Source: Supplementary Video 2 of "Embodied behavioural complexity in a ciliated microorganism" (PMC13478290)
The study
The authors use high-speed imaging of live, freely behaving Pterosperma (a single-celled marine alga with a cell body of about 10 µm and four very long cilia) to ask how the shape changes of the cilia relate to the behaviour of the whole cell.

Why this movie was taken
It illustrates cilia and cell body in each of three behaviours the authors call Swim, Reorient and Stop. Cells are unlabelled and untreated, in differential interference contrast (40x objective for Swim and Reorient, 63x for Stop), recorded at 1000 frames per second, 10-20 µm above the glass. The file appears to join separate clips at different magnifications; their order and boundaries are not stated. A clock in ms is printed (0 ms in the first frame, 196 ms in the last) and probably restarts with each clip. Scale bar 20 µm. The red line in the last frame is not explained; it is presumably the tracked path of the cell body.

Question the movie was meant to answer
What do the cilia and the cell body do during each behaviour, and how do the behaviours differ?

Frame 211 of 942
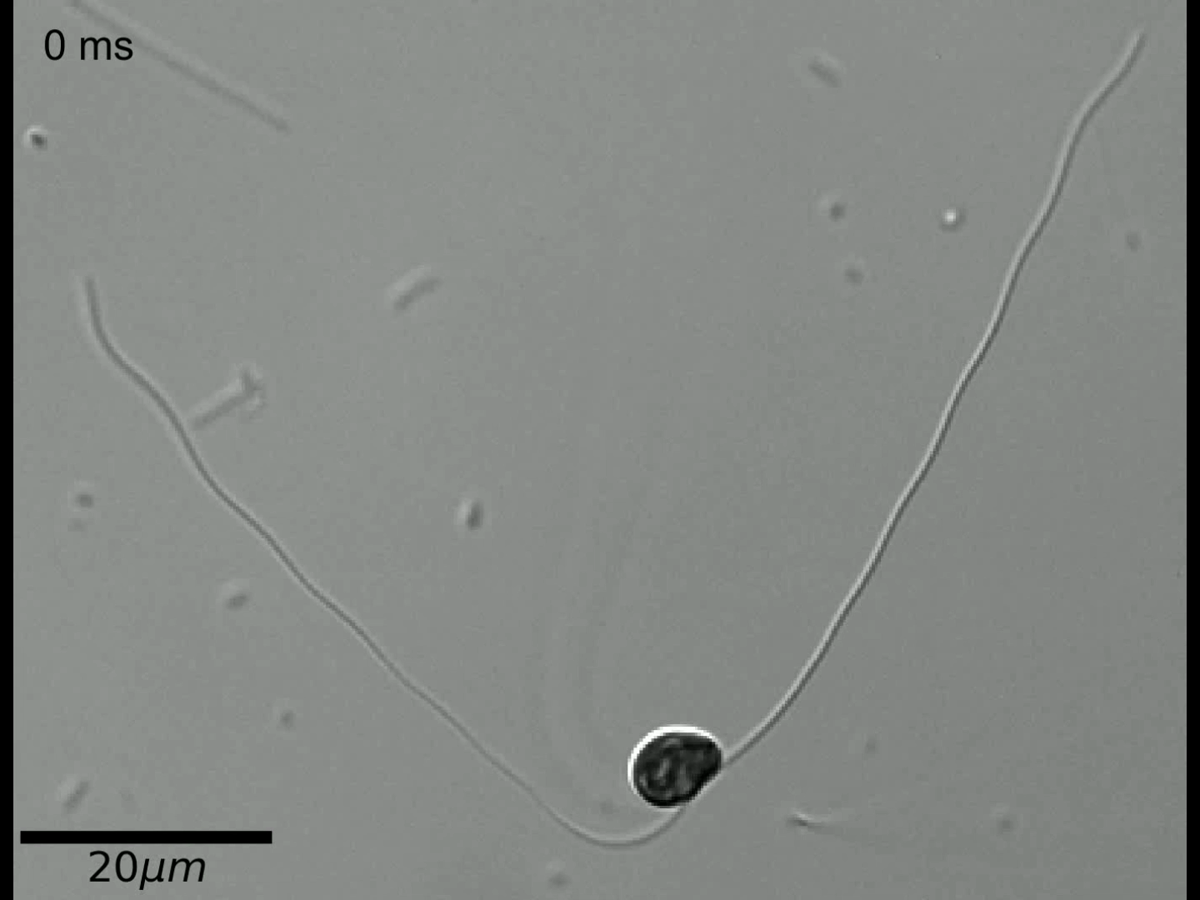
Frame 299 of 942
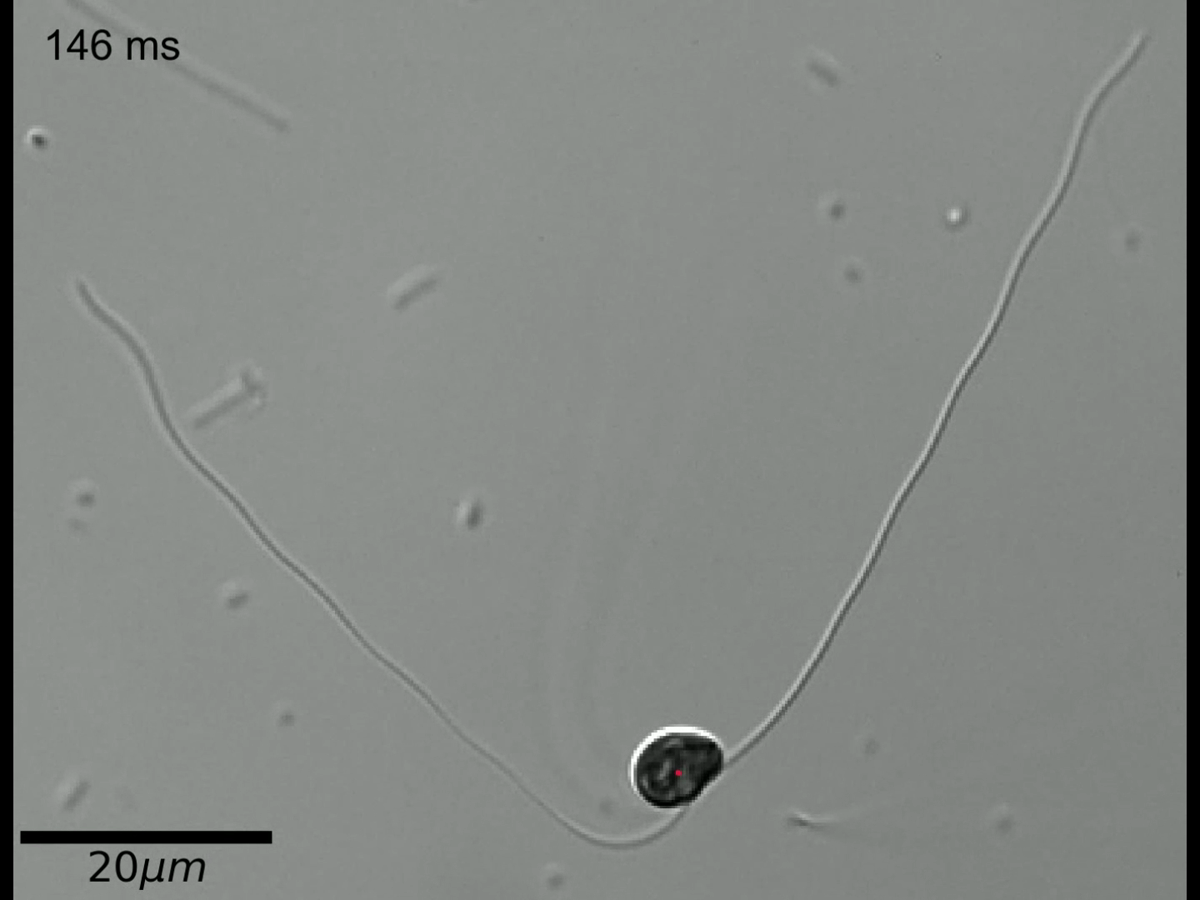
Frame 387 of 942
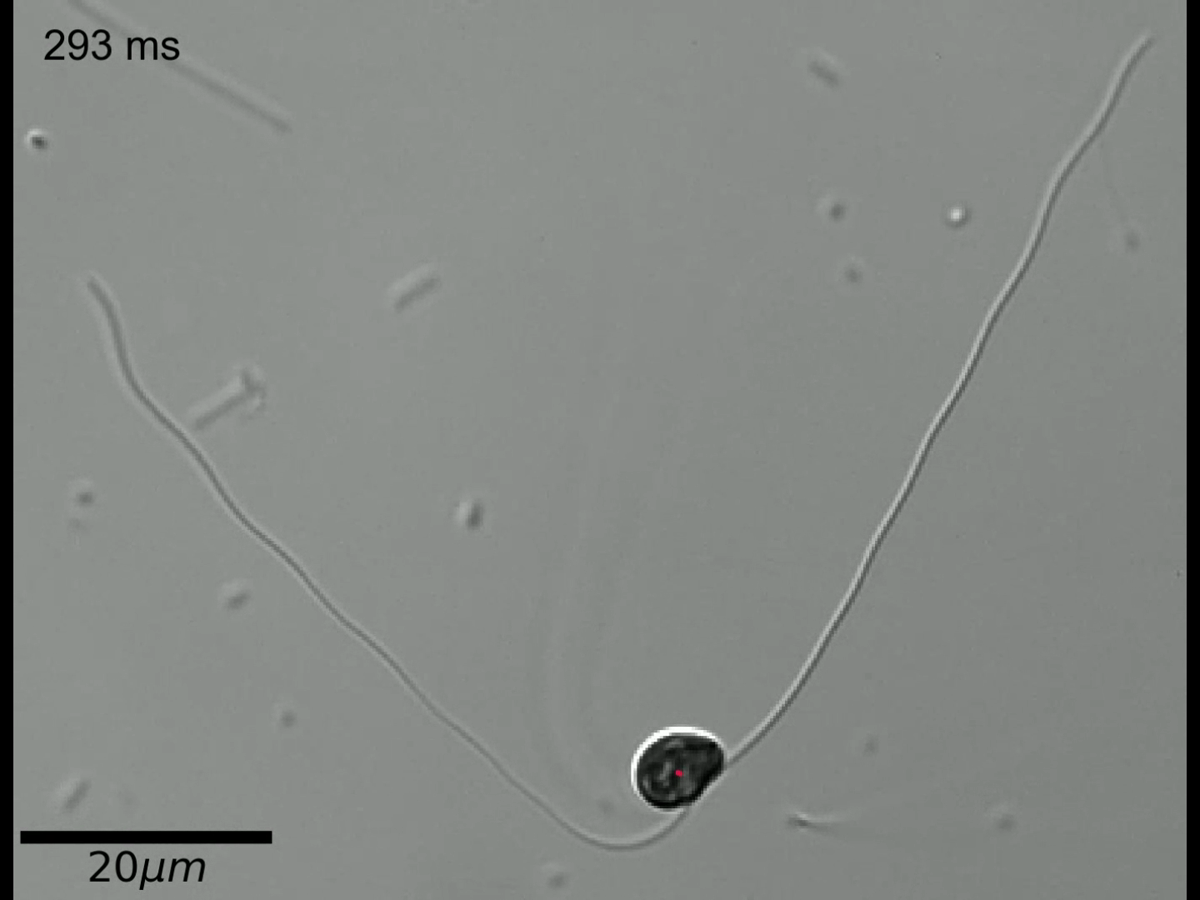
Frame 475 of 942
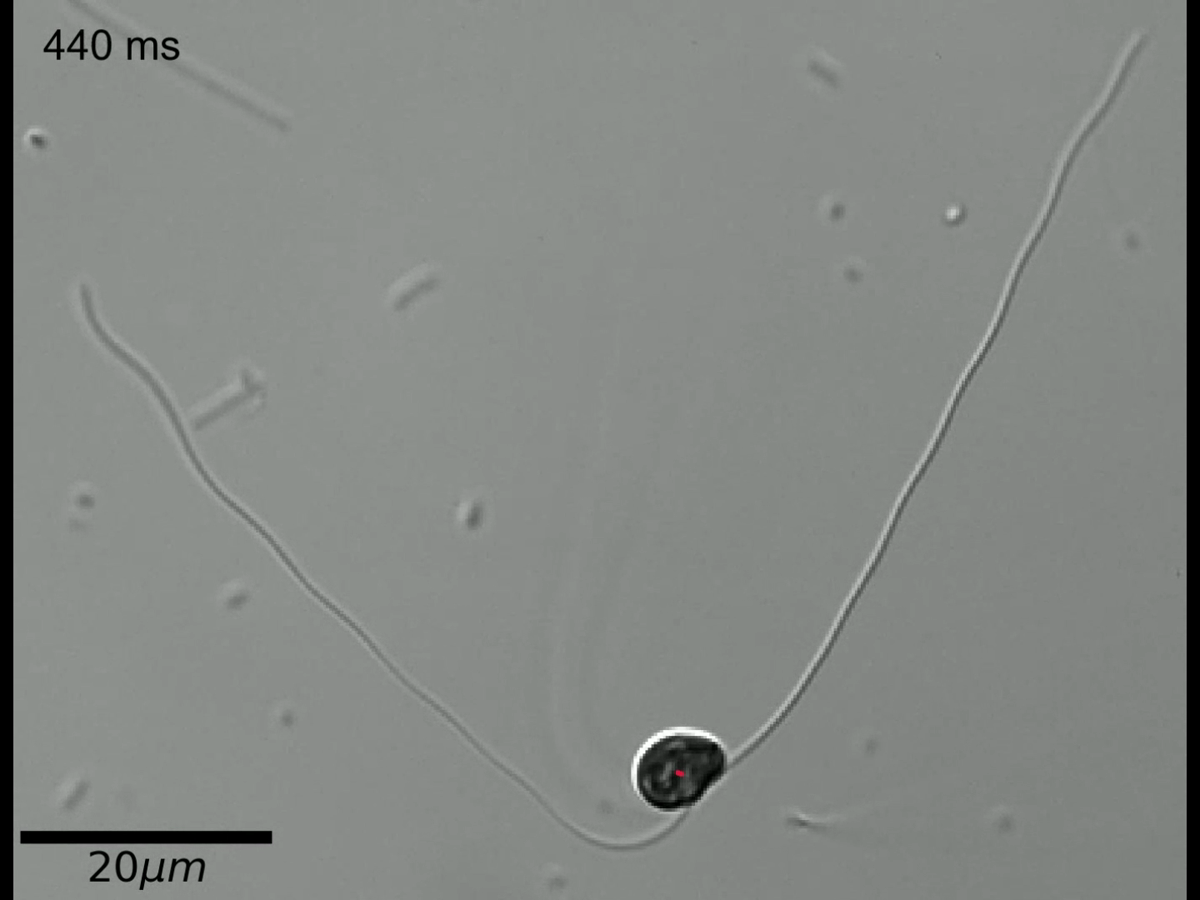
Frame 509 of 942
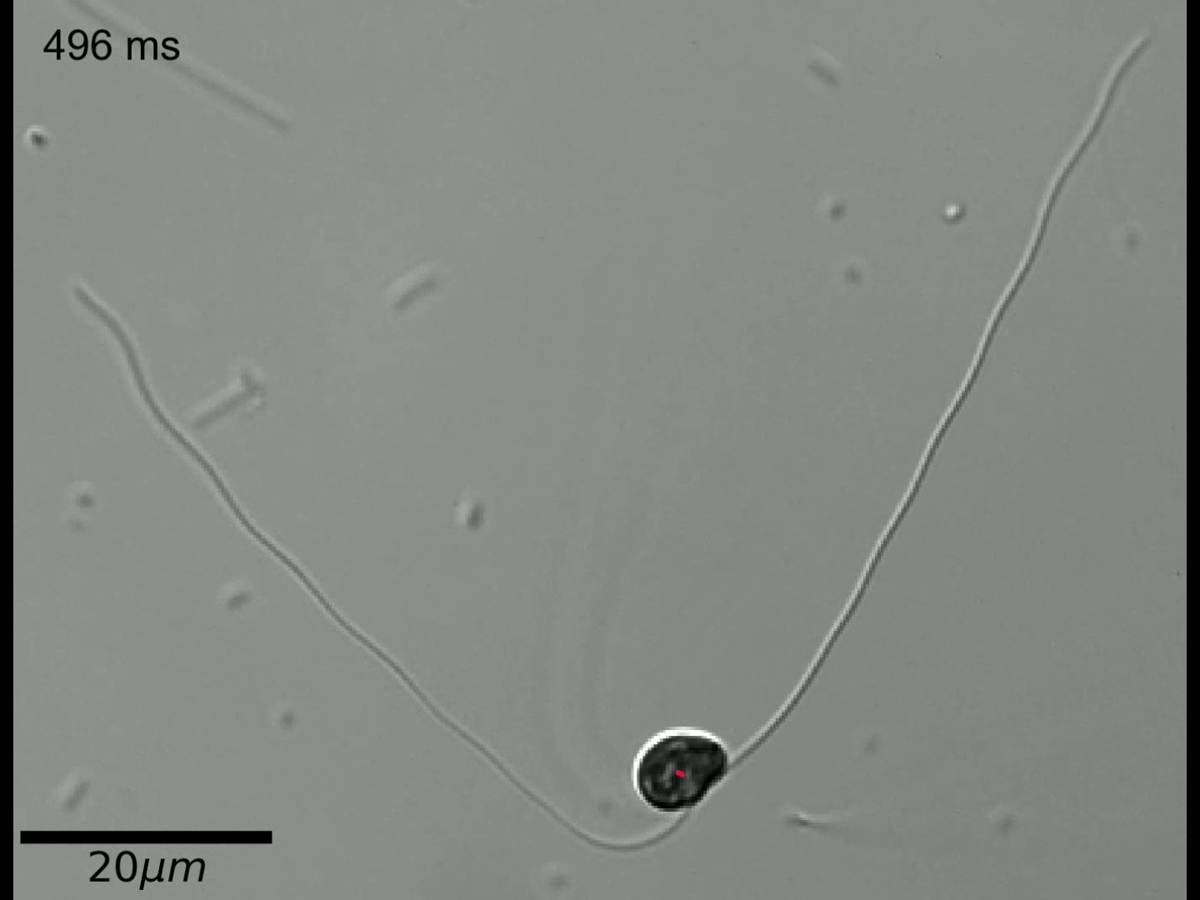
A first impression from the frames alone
The slow Stop ripple has a shorter wavelength than the fast Swim beat, opposite to simple viscous-elastic scaling. Stopped cilia carry several bends about 9-12 µm apart at about 9-12 Hz, while the swimmer's strand carries little more than one wave of 35-40 µm near 80 Hz. For an elastic filament in viscous fluid, the natural bending length grows as frequency falls, roughly as frequency to the power -1/4, so a beat about eight times slower should have longer waves, not waves three to four times shorter. Bundling raises stiffness and may lengthen Swim waves, but its quarter-power effect probably cannot account for the whole difference. Inference: Stop may be a distinct dynein oscillation mode, with wavelength set by motor control or internal shear, and not a Swim beat that has merely been slowed and flattened.

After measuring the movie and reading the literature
Slow stopped cilia ripple in shorter waves
In one stopped cell of this alga, two cilia rippled about eight times more slowly than the strand of one swimming cell but in waves four to five times shorter, a real pattern that the authors already plot as a separate low-frequency, short-wave branch.

First, the limits. No viscosity, ATP, calcium or dynein test exists here, no replicate Stop cell was measured, and my attempt to track a joined stopped strand in Video 3 failed. Cause is untested.

Pterosperma swims with four long cilia joined in one strand and spends most of its life stopped. The first reader saw that stopped cilia carry slow, closely spaced ripples and argued that a filament limited by bending stiffness and water drag should do the opposite.

The ripple is real. In 2 of 2 sharp cilia of one stopped cell I measured 11.1 Hz with 11.1 µm and 9.2 Hz with 11.3 µm, running base to tip, amplitude growing from about 0.2 to 0.4-0.7 µm. No wave could be measured in the right cilium's proximal 25 µm. The one swimmer beats at 81 Hz, wavelength about 48 µm along its axis and 55 µm along the strand, longer than the reader estimated. Stop is about eight times slower with waves four to five times shorter.

The elastic argument survives as a calculation with assumed stiffness and drag: scaling from Swim predicts 38-93 µm in Stop, even allowing for bundling. Video 3 weakens the bundling rival. In its one Swim-to-Stop clip the strand looks joined, yet the authors' plotted path falls from about 150 to 10 Hz while wavelength stays at 8-10 µm. Against my reading, wavelength there does lengthen slightly as the beat slows, the direction elasticity predicts, but with exponent -0.07 instead of -0.25; wavenumber is binned by shape mode; and its end value differs about 13 % from my direct measurement in Video 2.

But the finding is the paper's. Fig 3h plots a Swim diagonal and a high-wavenumber, low-frequency Stop band; the text calls Stop a novel oscillatory mode and its exit a discontinuous change of beat mode; the supplement says 'high k, low f ciliary oscillations' and that many stopping cilia never fully unbundle. Figs 2-4 and SI Fig 6 were viewed; Fig 1 was not. Reviewers asked about mechanism and the authors deferred it.

The physical idea is known too. In Chlamydomonas axonemes, halving frequency with low ATP leaves wavelength unchanged, and motor-response coefficients set wavelength when viscosity matters little. What I did not find stated is the stiffness-drag test on the Stop branch.

Whether Stop is a separate motor mode or the small-amplitude, near-threshold end of one system remains open. Changing viscosity, or ATP and calcium in permeabilised cells, would separate them.

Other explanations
1. Bundling stiffens Swim and lengthens its waves. At most 2-fold for 16-fold stiffness; the apparently joined stopping strand (1 clip) already has 8-10 µm waves, and the SI says many Stop cilia never fully unbundle. About 5 % as main cause; hidden separation below resolution is not excluded.
2. Stop is Swim merely slowed and flattened. Against: f and k rise before Stop, and the branches are separate. Below 5 %.
3. Swim obeys elastic scaling and only Stop departs. Against: digitised Swim exponent about -1.6 (1 clip); the paper says f ~ k. About 5 %.
4. One system near threshold: small waves are short, with no separate motor mode. Not excluded; fits the paper's single-control-parameter, Hopf suggestion. About 35 %.
5. Passive flapping. Against: coherent base-to-tip waves growing distally, at 11.1 and 9.2 Hz in two cilia of one cell. About 2 %.
6. Alias, scale or tracking artefact. Against: checks. About 1 %.

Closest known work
Nearest: PMC13478290 (the source; opened). Same organism, same result, low-f high-k Stop branch in a plot of 125 cells. Left over: only the explicit elastic-drag calculation.
PMC12709253 (opened in passages): Chlamydomonas axonemes; wavelength saturates near 15 µm and does not change when low ATP halves frequency ('frequency and wavelength are uncoupled'). Differs: wavelength constant, not shortened; no Stop mode.
PMC12242449 (opened in passages): Chlamydomonas axonemes, about 10-fold frequency range, wavelength close to length; in the low-viscosity limit a dynein curvature-response coefficient sets wavelength.
PMC4924999 (opened in passages): gives critical length 2pi(kappa/xi omega)^(1/4); short cilia lie below it, elastic forces dominate. Same reasoning as the reader's inference.
PMC7423358 (title and abstract only): external fluid friction negligible, internal friction dominates near the instability threshold.

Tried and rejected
Direct tracking of the stopped strand in Video 3 failed (script error at the scale-bar step) and calls ran out, so no independent check of the joined strand exists. First Swim tracking locked on the black border and was redone. Searches for Pterosperma flagella and for short, slow beat modes returned no earlier report of the Stop ripple in the hits listed. Alias, duplicate frames, hidden fast beat and passive motion were tested and rejected.

